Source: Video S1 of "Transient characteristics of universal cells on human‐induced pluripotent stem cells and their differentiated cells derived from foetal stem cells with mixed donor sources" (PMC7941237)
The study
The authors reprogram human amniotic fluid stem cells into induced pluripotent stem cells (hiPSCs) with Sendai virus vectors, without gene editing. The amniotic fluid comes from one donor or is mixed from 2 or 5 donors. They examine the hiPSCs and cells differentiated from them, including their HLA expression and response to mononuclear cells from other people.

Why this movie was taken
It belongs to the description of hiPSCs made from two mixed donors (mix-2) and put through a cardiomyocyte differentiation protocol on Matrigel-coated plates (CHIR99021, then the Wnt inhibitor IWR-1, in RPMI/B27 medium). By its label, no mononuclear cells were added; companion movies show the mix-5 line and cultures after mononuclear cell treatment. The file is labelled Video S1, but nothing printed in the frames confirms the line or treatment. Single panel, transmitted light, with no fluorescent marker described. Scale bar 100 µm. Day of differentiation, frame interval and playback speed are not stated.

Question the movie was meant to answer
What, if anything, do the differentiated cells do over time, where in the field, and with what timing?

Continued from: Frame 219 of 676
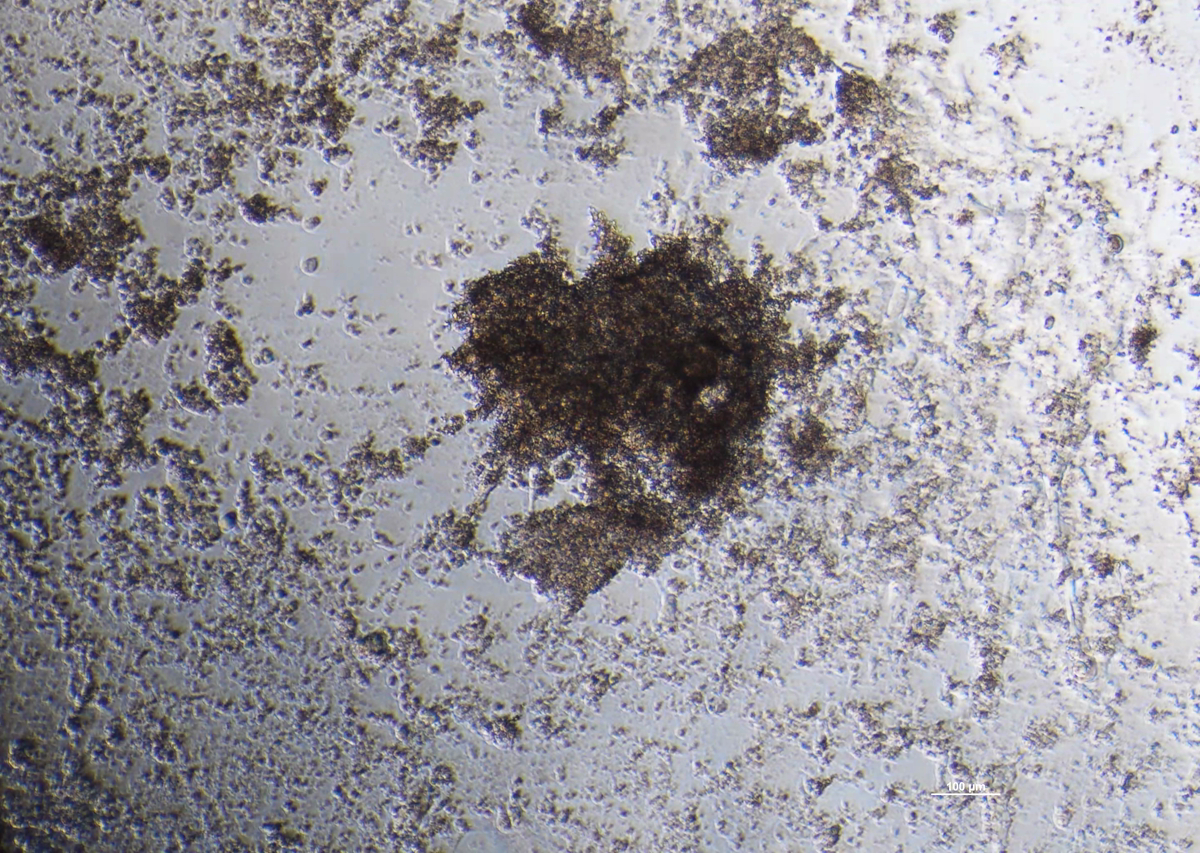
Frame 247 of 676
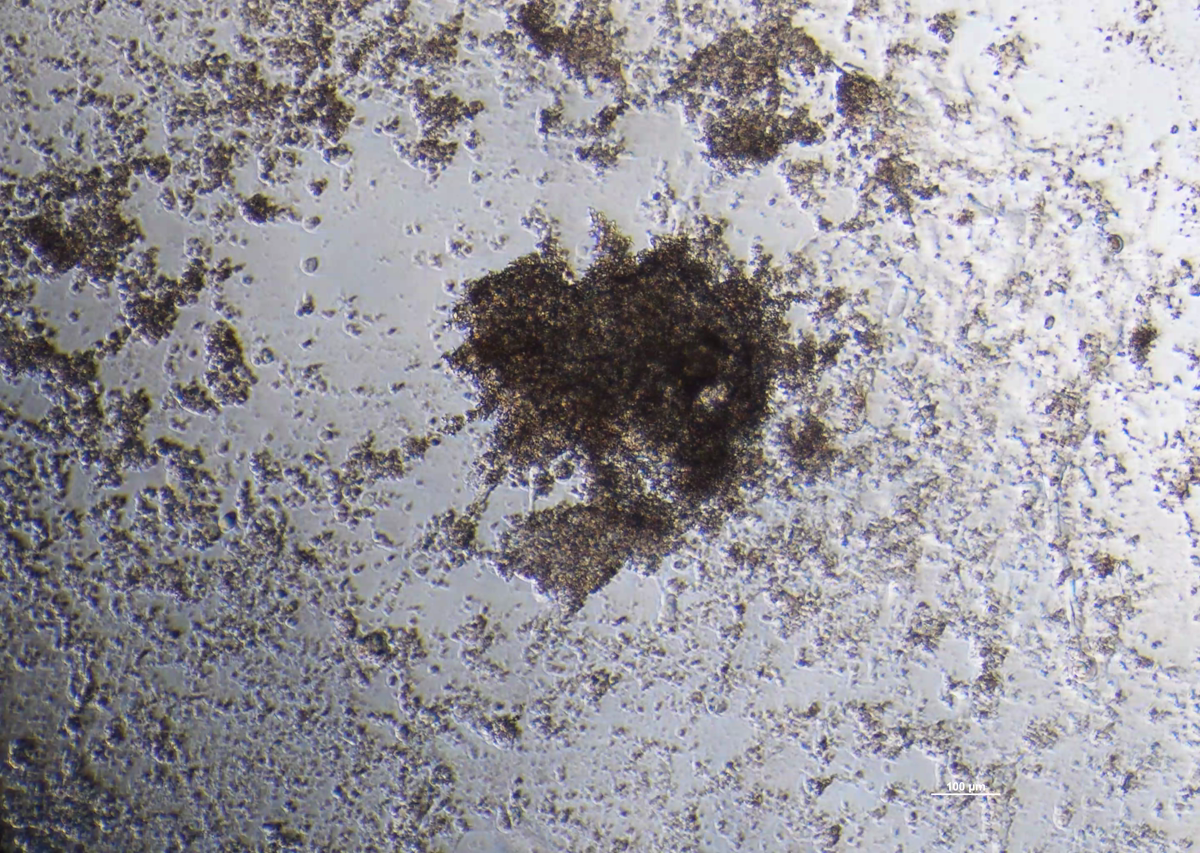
The aggregate beats a fourth time, about 66 frames after the third. Contraction starts at frame 233, the margin beside the strand is about 8 µm inside its resting place by frames 235 to 239, and half of the movement is undone by about frame 242. The darkening around the inner thin spot belongs to this beat: the open area shrinks by more than a quarter and recovers with the same timing as the margins.

Movement converges on the middle of the mass, which identifies a distributed contractile tissue and not a single twitching cell at its edge. The pull is uneven. The margin beside the strand travels two to three times farther than the spikes or the lobe, probably because it is less firmly attached or lies in line with more contracting cells. The size of the beat matches the earlier ones, so in other terms each release of calcium is recruiting about the same amount of force.

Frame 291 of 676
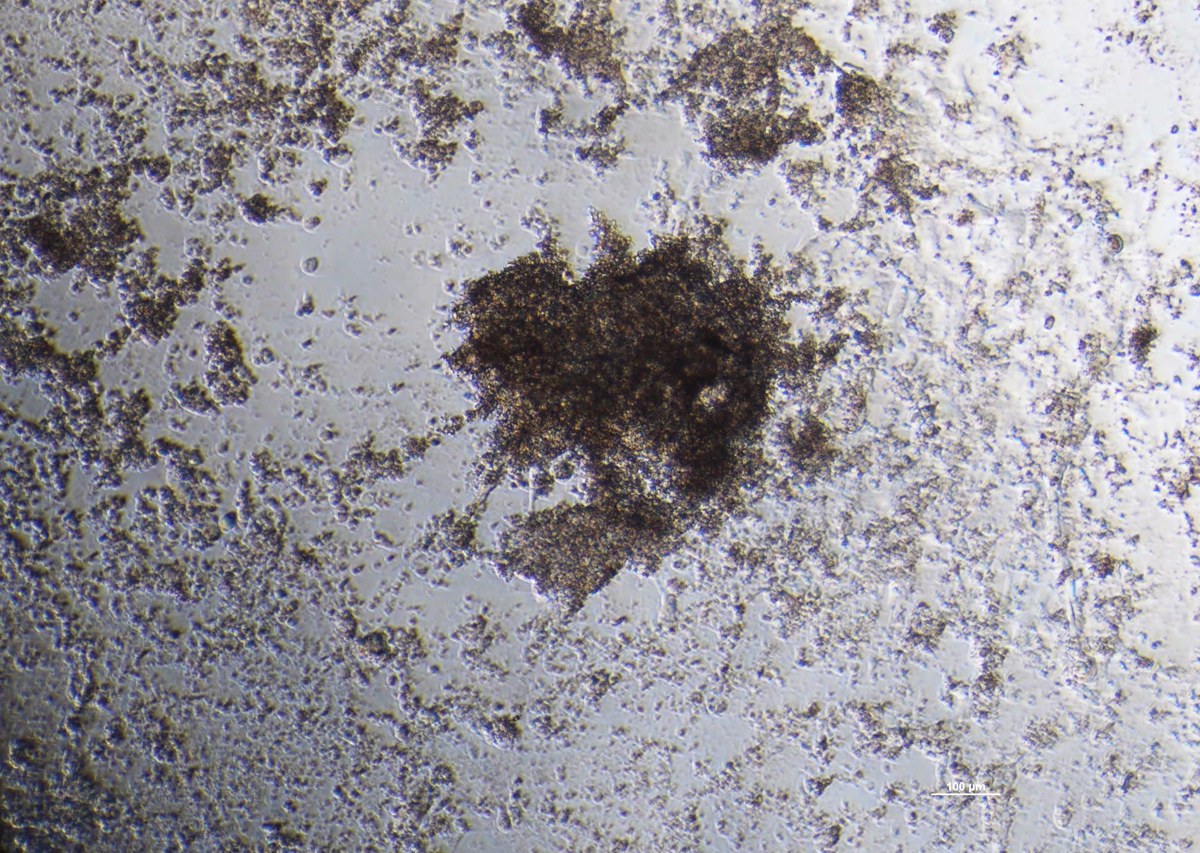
The aggregate finishes relaxing and then rests. At the start of the interval its margins still have about 1 µm to travel outward. They cover most of that within the next few frames, and then neither the mass nor the outlying clumps move until the end.

The slow tail says something about how the tissue relaxes. In heart cells, calcium removal and crossbridge detachment end active force. What remains is the recoil of a soft, viscous mass and its attachments, which would take longer than the muscle itself. That reading is probable here, since the fast part of the return is complete before the slow creep begins, but calcium is not imaged. The long quiet period also shows that no part of the culture fires early or out of turn, so no competing pacemaker is strong enough to move tissue during this pause.

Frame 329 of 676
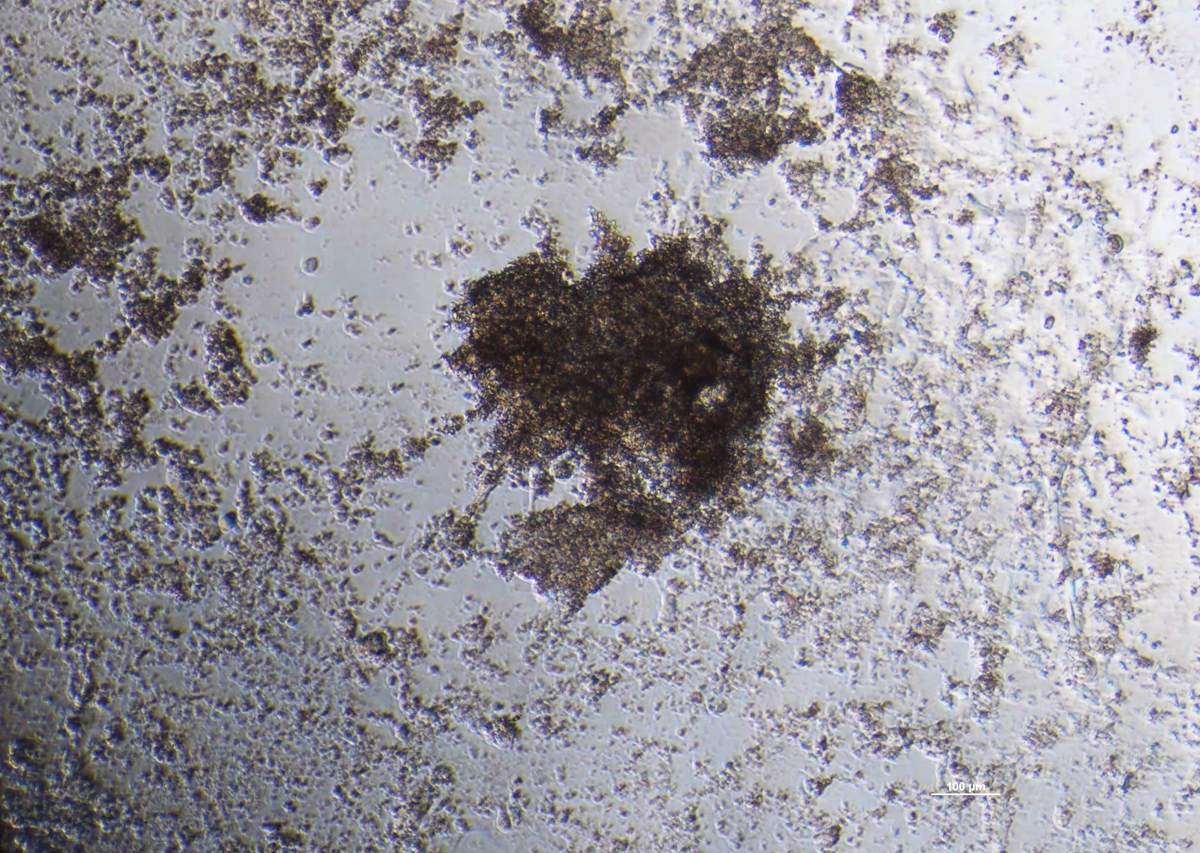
The aggregate beats a fifth time, about 66 frames after the fourth. Contraction begins at frame 299, peaks near frame 303, and is half reversed by about frame 308. The thin spot narrows as the grain around it shifts, and both recover with the relaxation, so these changes are part of the same contraction as the inward pull of the margins and lobe.

The margin movement of about 8 µm is more than one immature cardiomyocyte would be expected to produce, so many coupled cells are probably shortening together and adding up their displacements. The two clumps beyond the spiky margin again draw toward each other at nearly the same time. They pull along the line that joins them and not toward the main mass, which supports contractile cells within that outlying patch. If playback is near 30 frames per second, which is not stated, the contraction lasts about a third of a second at half height, a plausible duration for cells of this kind.

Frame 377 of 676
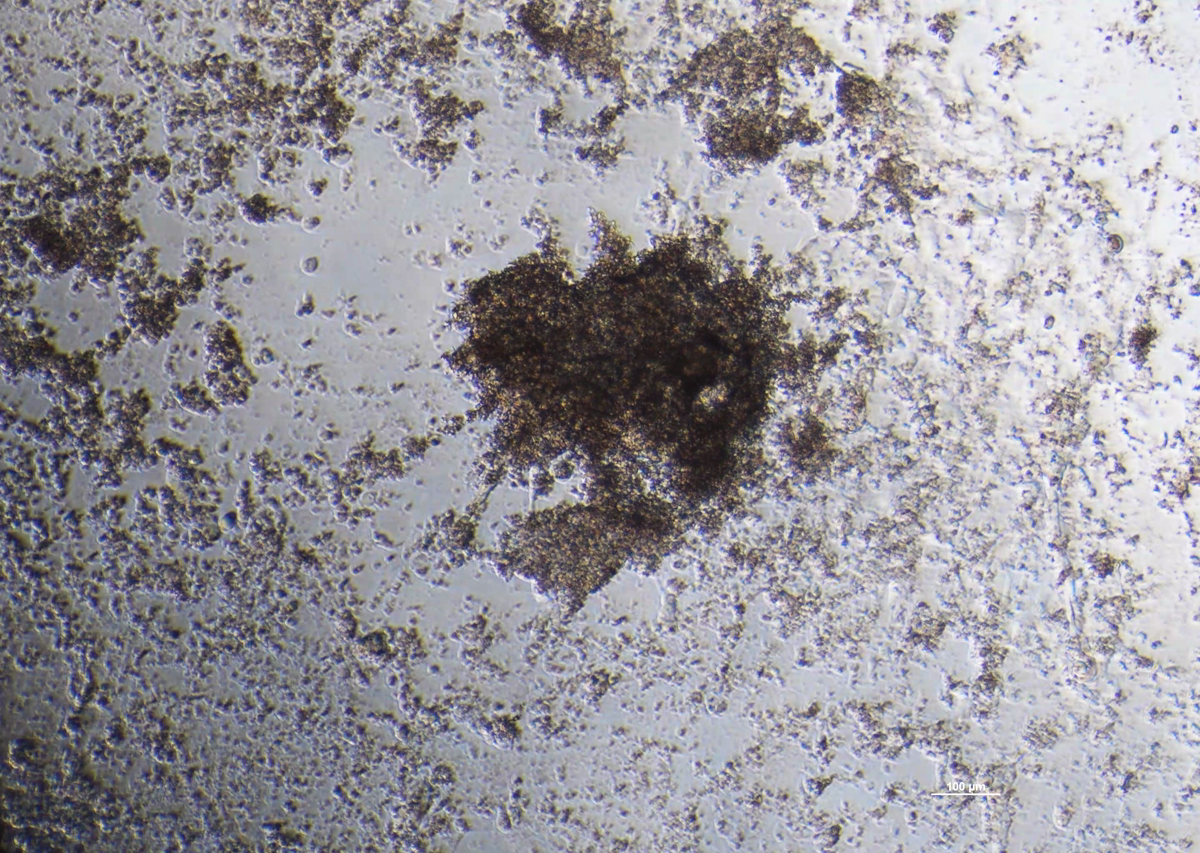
The aggregate rests through the first part of this interval and then beats a sixth time, about 64 frames after the fifth. Contraction starts at frame 363 and peaks near frame 367; by frame 377 the margins are within about 1 µm of their resting place. Shading changes above the thin spot accompany the inward movement of the strand-side margin, the spikes, the opposite margin and the lower lobe.

The small isolated clump, about 350 µm from the nearest edge of the mass, again moves a few frames after the main contraction. Its shift is a little over a micrometre, and it does not point straight at the mass, while the bodies between the two stay still. A thread under tension would drag it toward the mass. Electrical spread through a thin attached layer is therefore the better guess, though the layer itself cannot be made out and the shift is small.

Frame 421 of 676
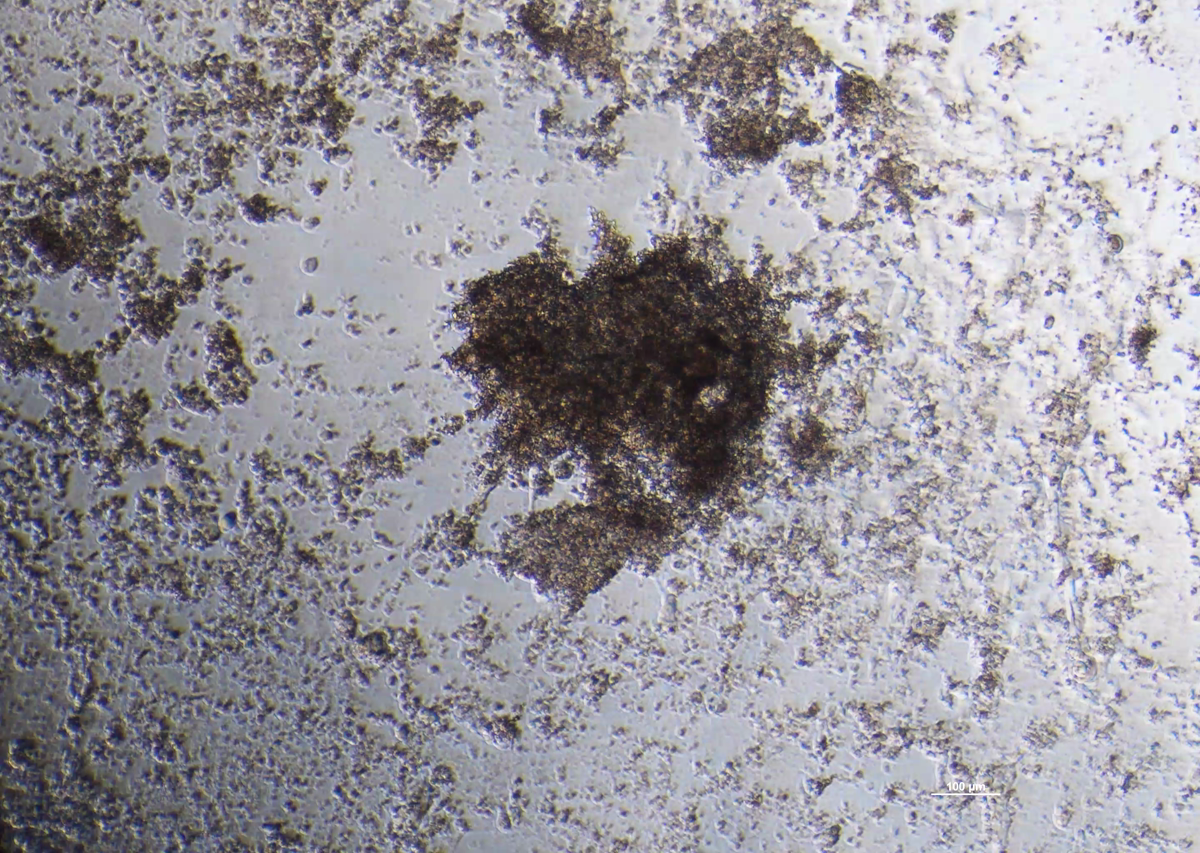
The aggregate completes its relaxation and rests, with only the last micrometre of recoil at the start and no movement afterwards. The main mass, lobe and outlying clumps all wait together, and none twitches alone.

Six beats have come at intervals of about 59 to 66 frames. Such a nearly regular cycle suggests that one dominant pacemaker region sets the timing and that the rest of the tissue follows it. When separate cardiomyocyte clusters were joined in another study, they settled on one shared rhythm slower than either had alone (PMC8178324), so the common rate need not be that of the fastest cells. If playback is 30 frames per second, which is not stated, this is about one beat every two seconds. Temperature could contribute: in one force-sensor study, iPSC-derived cardiomyocytes beat at 0.49 Hz at 24 °C and 1.31 Hz at 36 °C (PMC10098744). The temperature here is unknown.

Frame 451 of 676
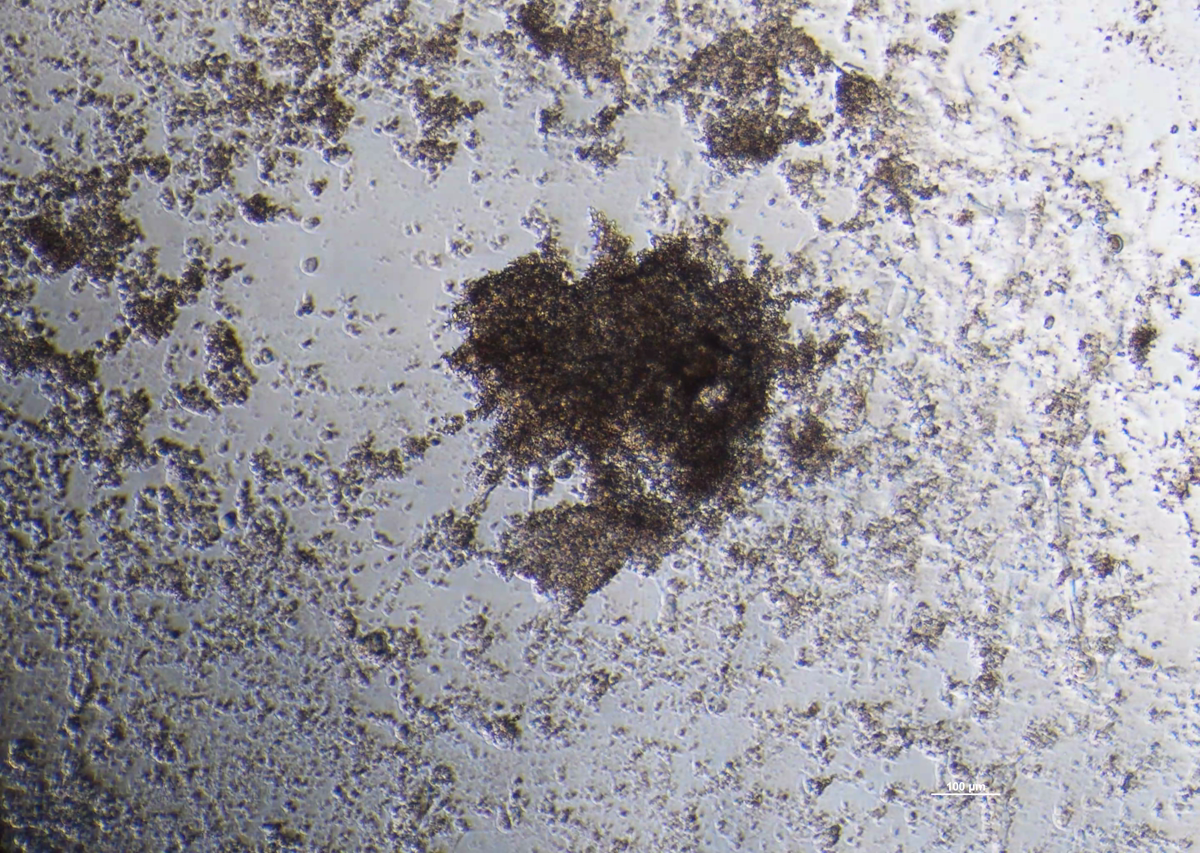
The aggregate beats a seventh time, about 64 frames after the sixth. Contraction starts at frame 427, peaks near frame 431, and has largely reversed by frame 443. The strand-side margin is again drawn about 8 µm inward, the lower lobe is lifted toward the mass, and the bright edge of the thin spot narrows and then sharpens as it reopens.

The tissue returns to the outline it had before the beat, so repeated contraction is not peeling it from its Matrigel or squeezing it into a permanently smaller ball. If the cells were slowly tightening through actomyosin tension, the resting outline would creep in one direction, and it does not. The beat has kept nearly the same size from the first to the seventh, so over this short recording there is no sign of fatigue or of a growing response.

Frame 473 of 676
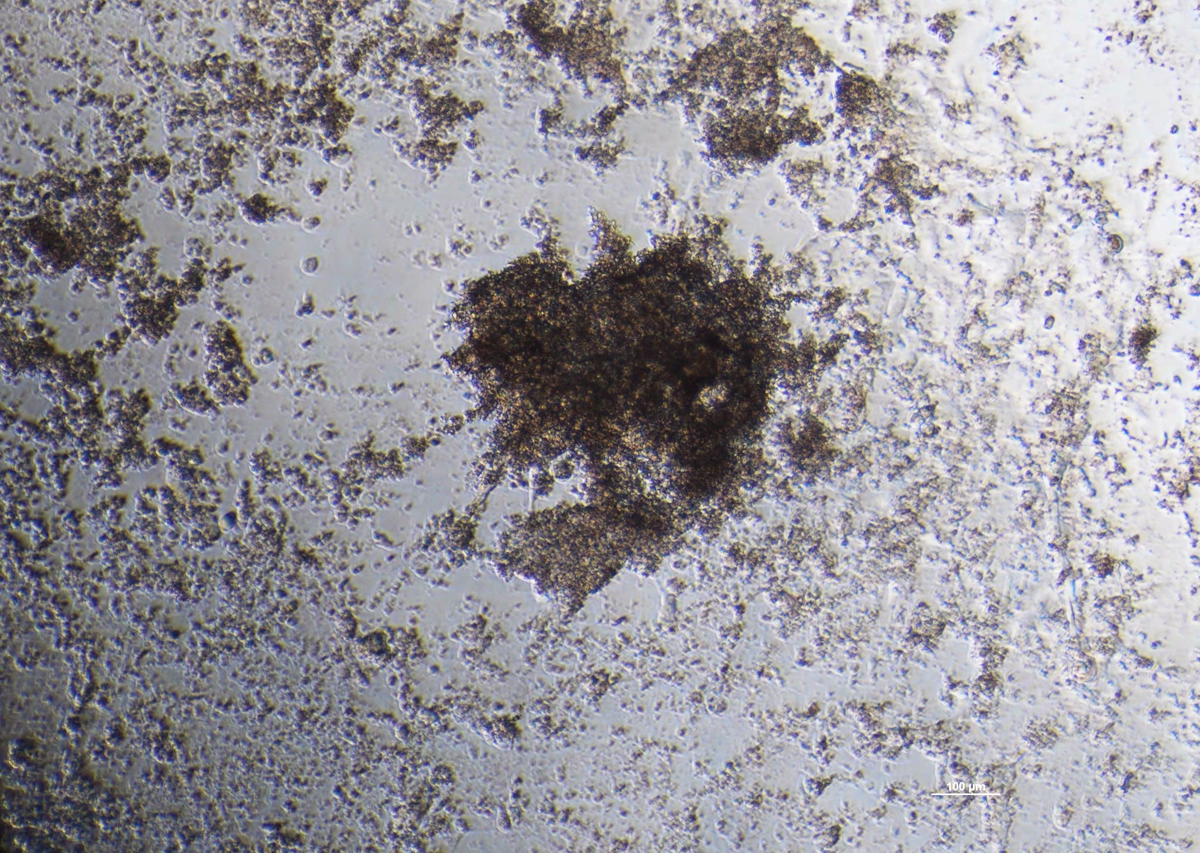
The aggregate rests, with movement below about half a micrometre throughout. The thin spot stays open, the margins and lobe hold their resting places, and the thinner granular material beyond the satellite clump keeps its pattern.

The outlying clumps that contract with the main mass are also silent here. If they were independent pacemakers with their own rates, their beats would be expected to fall at other times, including in pauses like this one. Their silence supports coupling to a common trigger, most simply through gap junctions and thin strands or sheets of cells. It is not proof, because clumps too weak to be seen could still be firing. The quiet phase reports on force and not on electrical activity, so the slow pacemaker depolarisation presumed to be under way could be shown only with a voltage or calcium dye.

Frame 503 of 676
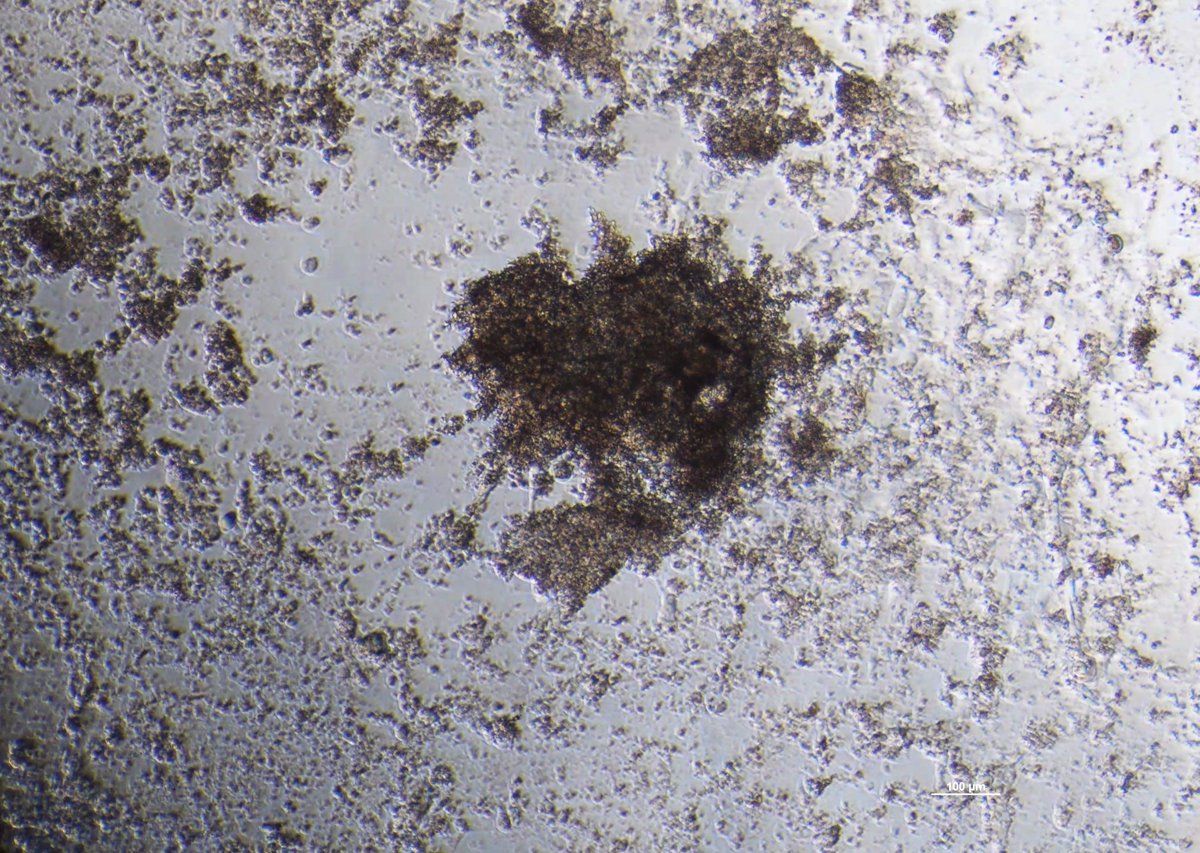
The aggregate beats an eighth time, roughly 59 frames after the seventh. The main contraction appears by frame 487, the mass stays shortened until about frame 493, and half of the movement is undone by about frame 496. The thin spot narrows and reopens with it. The two clumps beyond the spiky margin and the small isolated clump join in slightly later, as in earlier beats.

Just before this beat, near frames 481 to 485, the margin beside the strand slips about 2 µm away from the mass while the other margins stay still. This might be a local stretch, with cells elsewhere pulling on a weakly attached edge before that edge shortens itself. It has not been seen before earlier beats and coincides with a refresh of the video encoding, so it is more safely treated as unexplained. The main contraction cannot be dismissed in the same way, because opposite margins close together and then recoil.

